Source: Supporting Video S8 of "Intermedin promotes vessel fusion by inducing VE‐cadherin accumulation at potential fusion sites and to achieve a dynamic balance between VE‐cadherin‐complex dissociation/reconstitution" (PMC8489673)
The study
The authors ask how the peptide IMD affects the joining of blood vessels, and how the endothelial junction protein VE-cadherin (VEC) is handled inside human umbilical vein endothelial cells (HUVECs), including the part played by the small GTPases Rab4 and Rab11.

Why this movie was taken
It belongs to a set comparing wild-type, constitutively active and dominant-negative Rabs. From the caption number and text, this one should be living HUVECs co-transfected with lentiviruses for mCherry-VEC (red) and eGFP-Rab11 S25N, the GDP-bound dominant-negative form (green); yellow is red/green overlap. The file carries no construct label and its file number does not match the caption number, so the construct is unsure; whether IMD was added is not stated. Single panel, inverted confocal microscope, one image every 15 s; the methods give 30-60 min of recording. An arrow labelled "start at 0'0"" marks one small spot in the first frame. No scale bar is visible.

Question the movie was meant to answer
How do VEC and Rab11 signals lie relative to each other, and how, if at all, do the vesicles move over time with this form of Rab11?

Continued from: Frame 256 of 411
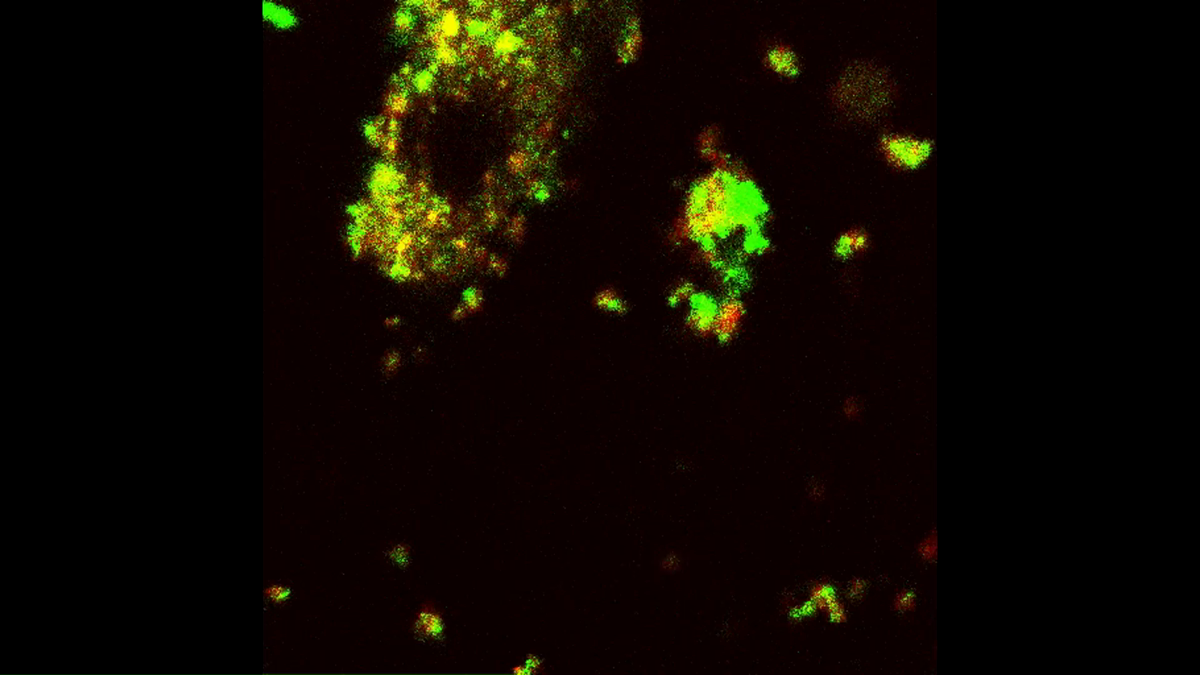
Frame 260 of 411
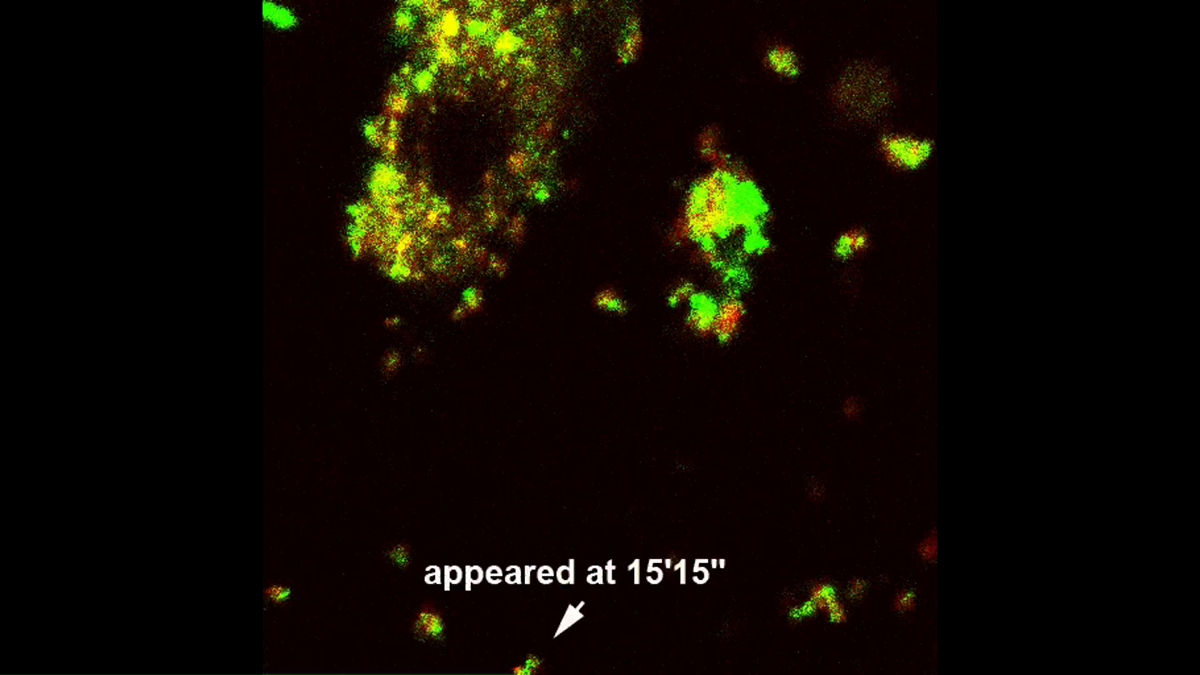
The cell and the arriving compartment have still had no time to act: the 15'15" scan is being held while its label blinks back on, and the VEC/Rab11 pool, the parked doublet and the Rab11-rich tip at the border all repeat down to the detector noise. The faint VEC/Rab11 punctum in the open area has not been lost, docked or bleached; the lettering simply covers it again, with a trace still showing at its edge, which confirms that it was never an arrival.

The compartment's single inward step therefore remains the only evidence that it moves, and neither a motor-driven run nor passive drift gains support. The quiet of the perinuclear pool across these held views should likewise not be counted as extra minutes of blocked Rab11-dependent export.

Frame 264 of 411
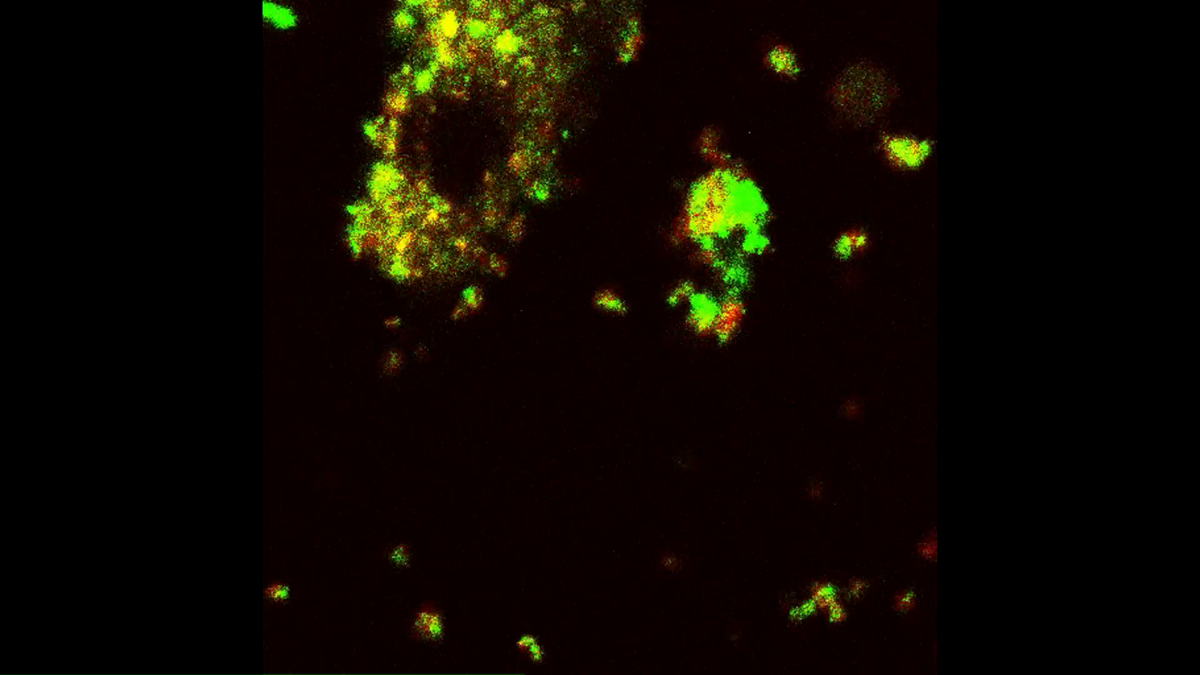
The compartment carrying VEC and Rab11 keeps moving inward, and its whole body is now in view. In the single 15 s step to 15'30" its leading edge advances by about 2-3 µm on my assumed nuclear scale, or 0.13-0.2 µm/s, leaving it about 1-1.5 µm inside the border. Neighbouring puncta hold position, which again excludes stage drift.

It also seems to have turned, by roughly a right angle: its mixed VEC/Rab11 lobe lay beside and behind the Rab11-rich end, and now leads while the Rab11-rich lobe trails. The two lobes stay joined, supporting one multidomain compartment or firmly attached neighbours, but my Rab11-rich "advancing end" was not a fixed front. Turning while travelling fits a loosely tethered or freely drifting body better than smooth motor hauling, though motors can also rotate cargo. At perhaps 3-4 µm long, it could be an endosome cluster or a cell fragment. The perinuclear pool and doublet stay parked, so this mobility says little about Rab11-dependent export.

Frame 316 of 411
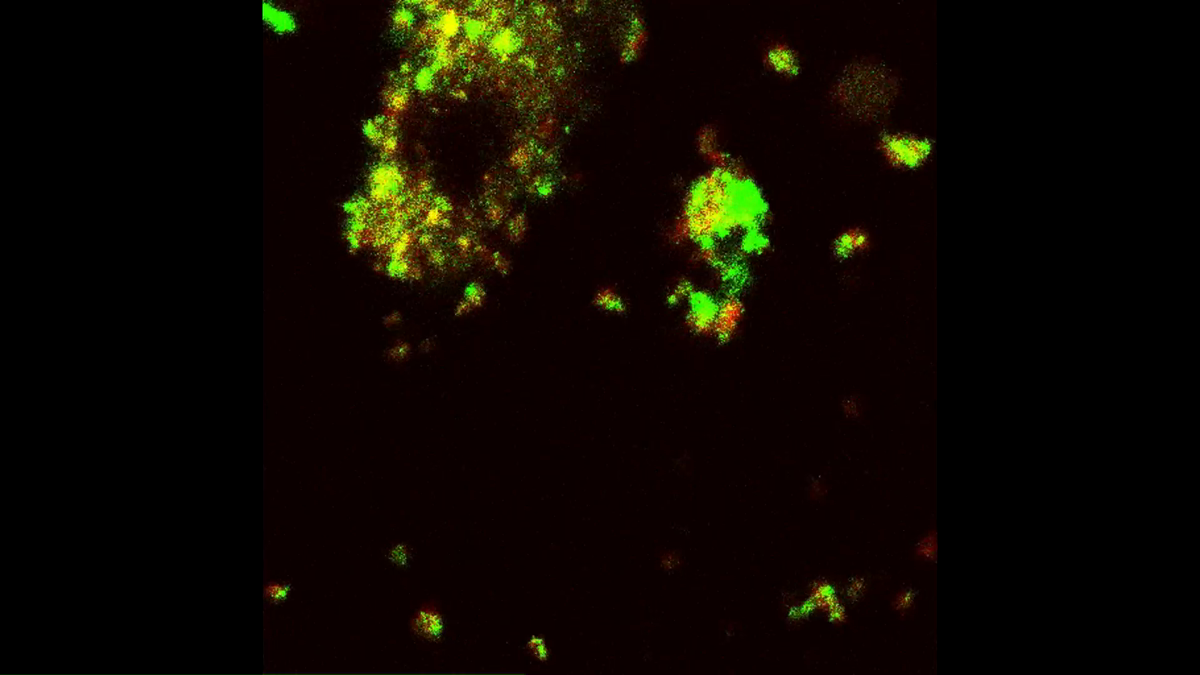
The compartment that came in at the border is moving back and forth rather than being carried inward. It drops back by about 2 µm and lies flat just inside the edge of view for three scans (15'45"-16'15"), returns and turns upright at 16'30", dips once more at 18'30", and otherwise hovers near its earlier spot, swaying sideways by about 1-1.5 µm. It looks smaller when low and flat, so part of it probably tips out of focus. I was wrong to say it "keeps moving inward": reversal with turning fits a loosely tethered endosome cluster or cell fragment better than sustained motor transport, though its Rab11 and VEC signals still travel together.

Late in the interval, the two faint puncta farthest below the nucleus shift together by about 1 µm toward it, while the nearer punctum and doublet barely move. A local tug by retracting cytoplasm is likely, but the cell margin is unlabelled.

The perinuclear pool still holds VEC and Rab11 and releases nothing visible, which fits impaired export but does not prove an S25N effect.

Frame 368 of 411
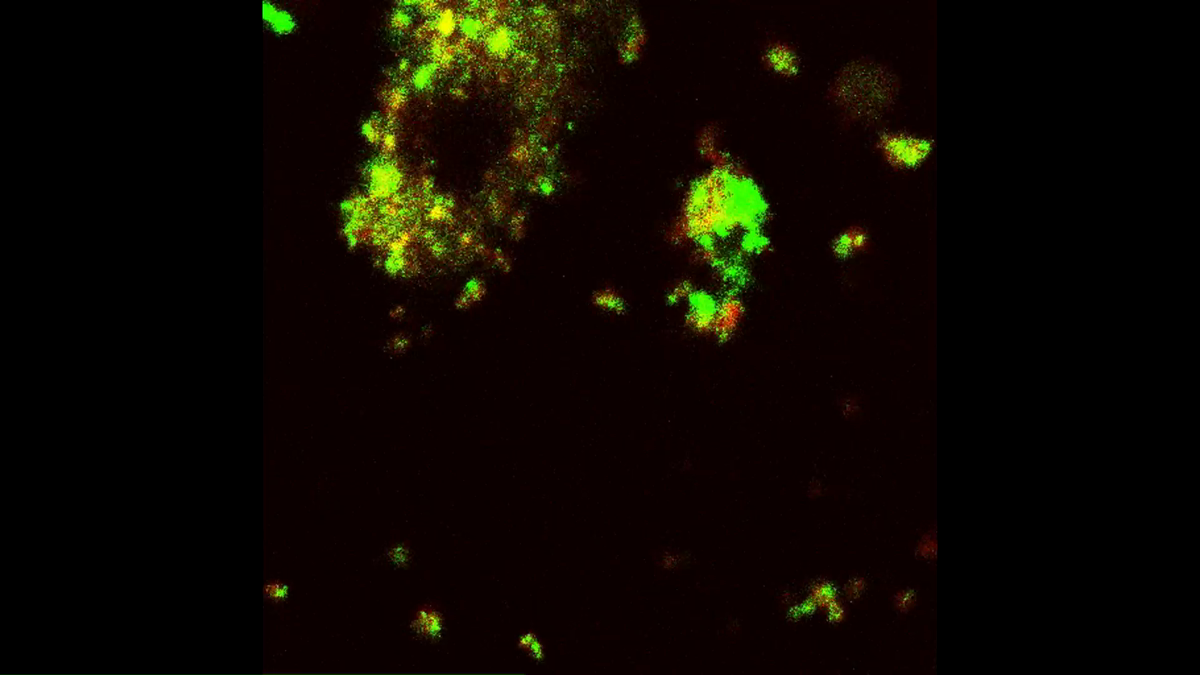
The cell resumes its slow creep and draws its outlying compartments after it, so the earlier quiet was a pause. The faint puncta below the nucleus move roughly 1-2 µm nearer, the VEC/Rab11 doublet follows by about 0.6 µm, and the nucleus itself shifts the same way by about 0.4 µm; the compact mass and remote puncta stay put. Spread over about three minutes, this fits contracting cytoplasm or a retreating rear margin far better than motor runs. Meanwhile the perinuclear clumps spread slightly outward along the nuclear flanks, by a few tenths of a micrometre, keeping their order, probably as the cell body reshapes.

The compartment near the border swings upright, flat, upright again, then oblique, with its VEC and Rab11 lobes still joined and little net travel. That repeated turning strengthens the case for a loosely tethered body moved by thermal or fluid motion.

The pool retains overlapping VEC and Rab11, with no outward departure visible at this sampling. This fits poor recycling, but still cannot single out Rab11 S25N from a generally sluggish cell.

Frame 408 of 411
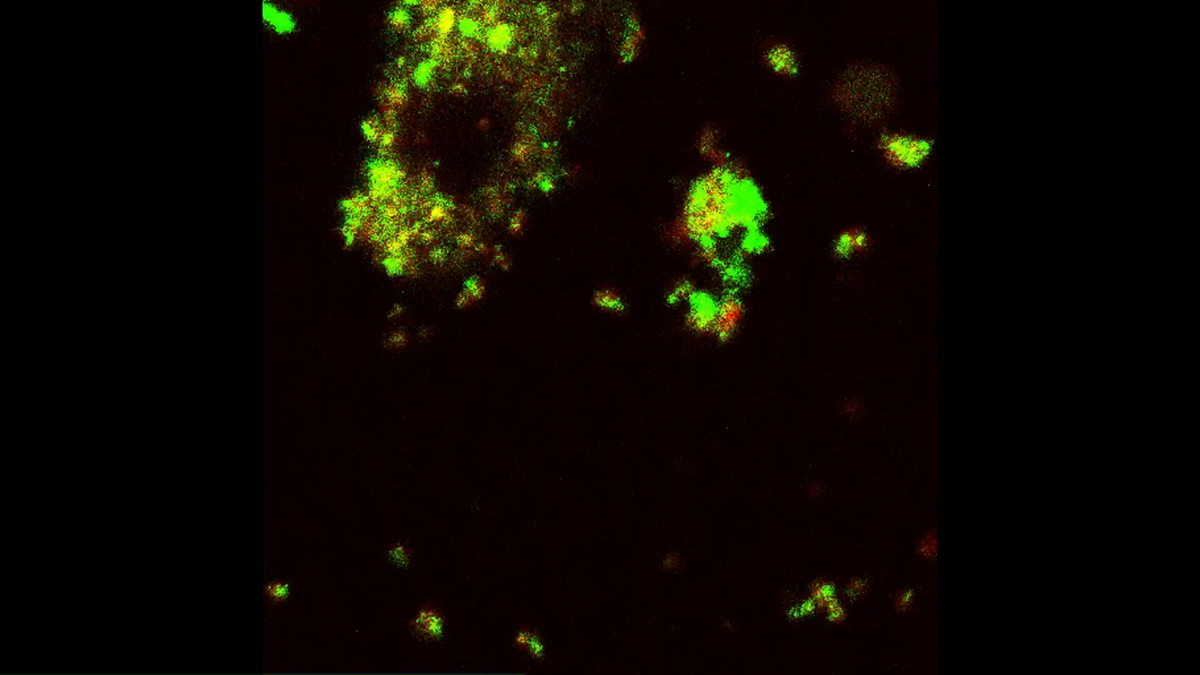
The cell ends as it began, with VEC and Rab11 overlapping in a crowded perinuclear pool that sends nothing visibly outward. The drawing-in is weakening: over two and a half minutes, the farthest punctum below the nucleus creeps about half a micrometre nearer, the VEC/Rab11 doublet hardly moves, and the nucleus and clumps beyond it edge only about 0.2 µm in the same direction. A VEC-rich compartment on the nuclear flank sharpens in place, probably by a focus change. A faint VEC spot over the nucleus, barely hinted at one scan earlier, shows clearly only in the last scan, too briefly to call an arrival.

The compartment near the border changes its make-up. From 23'45" its two lobes stretch apart with a dimmer bridge between them, and the mixed lobe abruptly loses about a third of its Rab11 but under a tenth of its VEC, staying so for the last four scans. The other lobe's balance is unchanged, so bleaching is not the cause. Rab11 and VEC domains may be separating, or the body may have tilted so that Rab11 left the focal plane; no split is seen.

Overall, the two proteins still share compartments, which mostly jostle, creep or turn. That fits blocked outward recycling under S25N, but showing it requires the wild-type cells and a check of cell health.

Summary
Endothelial cells internalise VE-cadherin (VEC) and sort it for return or degradation. In other cells, GTP-bound Rab11 sends recycling cargo outward, and S25N usually impairs this; in HUVECs, Rab11 S25N could not restore IMD-driven VEC relocation [PMC6035189]. Here one HUVEC kept VEC and Rab11 in overlapping perinuclear compartments for the whole 24.5 minutes. These compartments jostled locally, and none was seen leaving for the periphery.

The arrowed vesicle stepped away from the compact mass by 0'15" (frame 12), turned back and was lost by 2 min. In the first minute a Rab11-bright body slid in at the upper border and halted. From the first three minutes (by frame 60) to the end, the cell body crept slowly, its nucleus shifting about 2-3 µm on an assumed nuclear width. VEC/Rab11 puncta below it followed by about 3-6 µm, slower at frames 164-216 and pausing at 216-248, probably carried by contracting cytoplasm or a retreating rear margin. At 15'15" a two-lobed VEC/Rab11 body entered at the border, was fully in view by frame 264, then dropped back, turned and hovered; from 23'45" its lobes drew apart without splitting. Most distant puncta stayed still.

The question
The movie answers partly. On position it is fairly clear: VEC and Rab11 overlap in the perinuclear pool to the same degree throughout (pixel correlation about 0.9 at frames 12, 112, 248 and 408, against 0.2-0.4 when one channel is displaced), and lie side by side in many puncta. The doublet stays joined as it creeps.

On movement, most compartments are parked, jostling or riding on the creeping cell. The arrowed vesicle (lost by 2 min) and the lower border body (frames 252-408) reverse direction, and the upper border body stops after a minute; none shows sustained outward transport, although runs shorter than 15 s or outside the focal plane would be missed.

It cannot show that Rab11 S25N causes this. The construct is unconfirmed, wild-type cells are not identifiable, cell health is unknown, and many still puncta may lie outside the cell. Another movie of the set (S7, construct also unlabelled) likewise shows a body swinging while its neighbours stay parked, so that behaviour may not be special to this construct.

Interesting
1. VEC signal falls by about 38% in the cell while Rab11 falls by about 7%, but distant puncta lose about as much VEC. mCherry bleaching is likeliest, and clumps above the nucleus that look mixed at first and Rab11-dominated later fit it, partly because some began saturated. VEC loss by sorting or degradation is possible (low confidence). Test: vary the light dose, block lysosomes and measure each channel against fixed-cell controls.

2. The lower border body's mixed lobe loses about a third of its Rab11 in one step at frame 396 but under a tenth of its VEC, as the lobes stretch apart. The change is measured and lasts four scans; whether it is sorting of VEC from Rab11 or tilting out of focus is unknown. Test: fast z-stacks with a membrane dye. The same dye with a migrasome marker such as tetraspanin-4 would show whether this and the distant still puncta are endosomes in thin cytoplasm or fragments left on the substrate.

3. The Rab11-rich body with little VEC, only a trace at the upper border in frame 1, enters over the first minute and then stays. It may be a compartment that excludes VEC, or a fragment of another cell. The VEC-poor signal is fairly certain, its meaning is not. Test: use a wider field, transferrin loading and single-label bleed-through controls.

